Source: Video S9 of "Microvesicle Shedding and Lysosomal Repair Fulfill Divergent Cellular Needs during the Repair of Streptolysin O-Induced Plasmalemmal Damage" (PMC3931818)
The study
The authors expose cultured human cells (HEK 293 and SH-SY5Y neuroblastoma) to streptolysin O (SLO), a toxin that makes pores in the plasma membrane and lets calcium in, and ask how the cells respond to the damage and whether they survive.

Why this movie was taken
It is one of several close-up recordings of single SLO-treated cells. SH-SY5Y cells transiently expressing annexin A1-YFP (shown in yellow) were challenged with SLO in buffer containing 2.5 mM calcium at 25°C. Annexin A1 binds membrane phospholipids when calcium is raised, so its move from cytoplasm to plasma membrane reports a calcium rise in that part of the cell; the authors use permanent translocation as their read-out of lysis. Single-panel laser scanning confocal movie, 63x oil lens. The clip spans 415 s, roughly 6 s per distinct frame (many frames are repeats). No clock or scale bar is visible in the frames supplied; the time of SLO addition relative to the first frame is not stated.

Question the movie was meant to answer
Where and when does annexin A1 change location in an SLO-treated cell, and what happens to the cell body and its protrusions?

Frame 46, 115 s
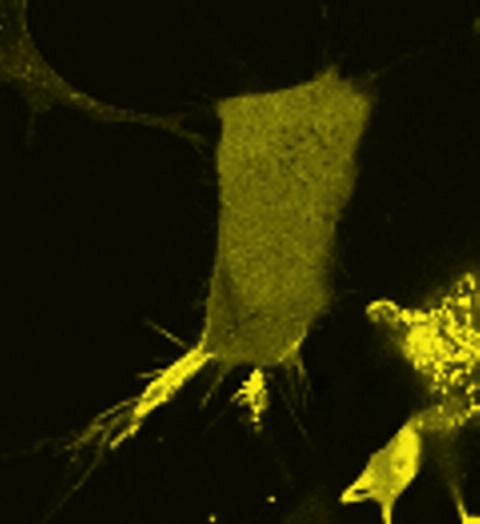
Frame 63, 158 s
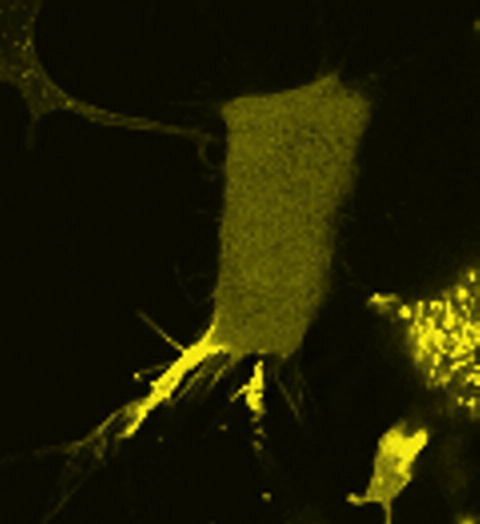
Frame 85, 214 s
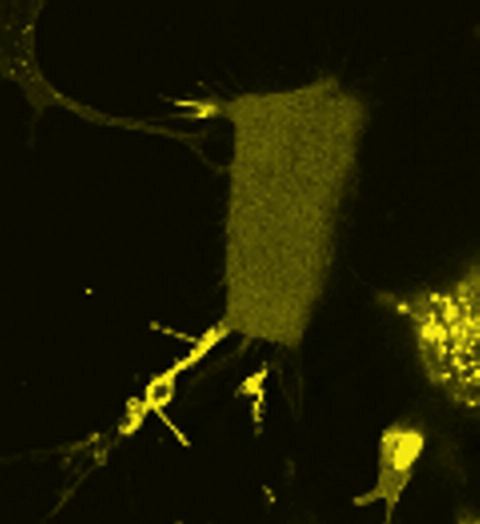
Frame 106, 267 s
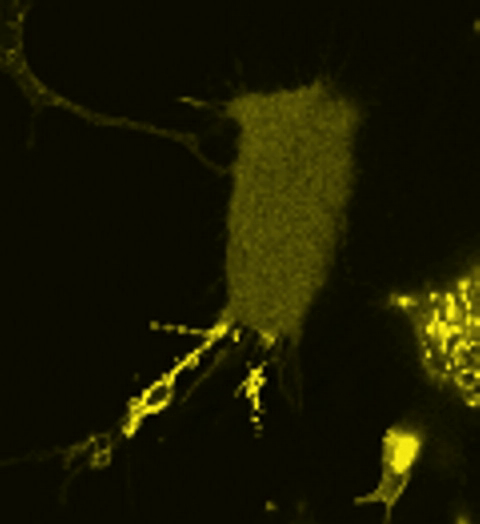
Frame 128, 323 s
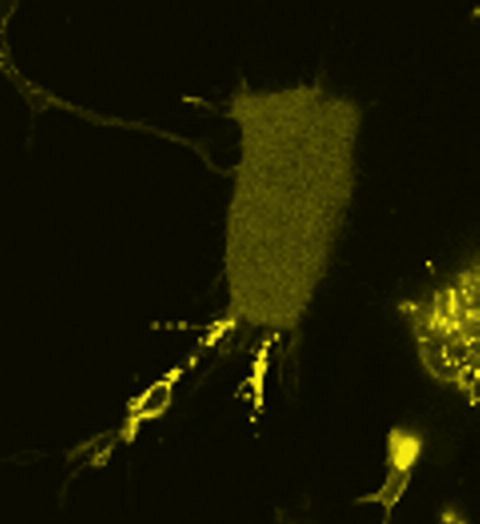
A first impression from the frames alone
The same pole of the soma is breached repeatedly and clears in about 8-17 s. Seen: annexin lines the base at about 115 s and strongly at 163-168 s, the basal cytoplasm dims briefly at 153 s, and a local flare occurs at 336-346 s; each largely reverses. Inference: this could be an unstable seal at the damaged process roots that reopens, or repeated new pores close by. The later events stay more local, which would fit a plug that improves or a smaller exposed area. The scan interval of roughly 6 s may miss shorter pulses.

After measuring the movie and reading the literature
Repeated brief membrane alarms where cell processes attach
In one toxin-treated nerve-like cell, a calcium-sensing protein left the cytoplasm at the process-bearing end of the cell body and came back four or five times in under six minutes; why it did so was not tested.

What was not tested comes first. The cause needs calcium imaging, an impermeant dye and toxin washout, none of which these movies contain. The toxin-free comparison I ran (S2) failed to separate toxin from control, and box traces in S11 did not confirm repeats.

What is seen concerns one SH-SY5Y cell. Annexin A1 leaves the cytoplasm at the process-bearing base and returns in 5 dips, or 4 if those at 153 and 163 s are one event. Base/mid cytoplasm falls beyond 3 robust SD at 115-122, 153, 163, 244 and 336-341 s and recovers within one or two scans. Difference maps show membrane gain at each dip and reversal after the 163 and 341 s scans. Top and right controls pass threshold only around the largest event. The angular edge map places strong signal only at the base.

Several measurements complicate this. Origins shift between left root, right corner, whole base and middle root. An upper-left flare at 201-262 s lies elsewhere. Process roots stay bright, so rapid clearance applies to basal cytoplasm, not to the roots. The soma loses over half its cytoplasmic signal for good by 171 s. Dip size does not fall steadily, and 153 and 341 s are near threshold. Focus changes at about 354-367 s, so the last recovery rests on one scan.

The account I favour, at about 50%, is local calcium entry or spill near this end that is cleared or confined each time. New pores or tears nearby are next, at about 30%. One reopening seal is less likely (15%), because the left process still looks continuous through the dip at 244 s; the last flares at the middle root remain compatible with it.

In other movies, 2 of 3 inspected S11 cells show stuttering flares at a process-bearing pole, by eye. In S5, one cell flashes at its lower left, top and then all round, which favours scattered hits. S7 ends in lysis; S8 shows no clear repeat.

The source paper shows this cell as three stills in Fig 6C and reports efficient repair, without mentioning recurrence. A review attributes multiphasic calcium responses to toxin pores closing or being removed. What remains new is the count, timing and position of repeated episodes in one cell. Two closely related older papers could not be opened, so this is scored as a new case of a known kind.

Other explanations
(a) One torn-process seal reopening, about 15%. For: flares at 267-341 s share the middle root. Against: for the dips up to 244 s the left process still looks continuous, with gaps only from about 285-306 s, so no torn end is seen; origins move. Test needed: impermeant dye after washout; cannot be run.

(b) Independent new toxin pores or tears near the base, about 30%. For: no washout is described; the upper-left flare; S5 upper-left cell flashes at its lower left (62-79 s), then its top (92-96 s), then cell-wide (100-117 s). Against: 5 of 5 dips and most flares lie at the base. Preferred hits on thin adherent edges could explain that. Same test needed.

(c) Store release or intrinsic oscillation, under 5%. Not tested; shifting local origins argue against a cell-wide oscillator.

(d) Artefact, under 3% for the 163 s event, higher for the near-threshold 153 s dip. Opposite changes in membrane and cytoplasm, reversal, and flat controls argue against focus or bleaching. Saturated process pixels prevent a mass balance.

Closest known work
Nearest opened: PMC3931818 (source). Same reporter, toxin and this cell, reversible annexin A1 translocation and demarcation at process bases. Left as new: the count, timing and shifting position of repeated episodes at the base of one cell.

PMC6215193 (review, passages opened): multiphasic calcium with pore-forming toxins from pore opening/closing or progressive elimination by repair; oscillations for LLO and E. coli HlyA. Same idea of repeated transients; no process-root localisation in the passages read.

Abstract only: PMC5769656 (repeated experimental wounds reseal faster), PMC8877144 (annexins A4/A6 spread from one laser wound).

Not found or opened: Babiychuk 2009 (SLO repair/lysis switch) and the 2011 blebbing paper. They may show repeated annexin transients, so novelty is not established.

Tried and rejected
1. Lowest segmentation band jumped onto bright process; its 200+ values discarded.
2. Base-edge columns contaminated by process pixels after about 215 s, and the inner/ref rise at 336-341 s (1.18, 1.72) is the opposite of the a check dip because the detected edge slid onto the flare (base y 359-365 against about 325-330); I judge a check the better measure.
3. S11 boxes for cells c and b slid off moving cells. They did not confirm the repeats, which rest on images only.
4. Edge scan, S2 against S11: toxin-free S2 cells scored up to 0.184, overlapping S11 values; probably movement and neighbours, but as run it did not separate toxin from control.
5. A plug that improves steadily: not supported (dip sizes 0.22, 0.14, 0.40, 0.19, 0.16).
6. Correction to my first submission: I said S5 shows single translocations only. Its upper-left cell flashes at separate sites; probabilities lowered.

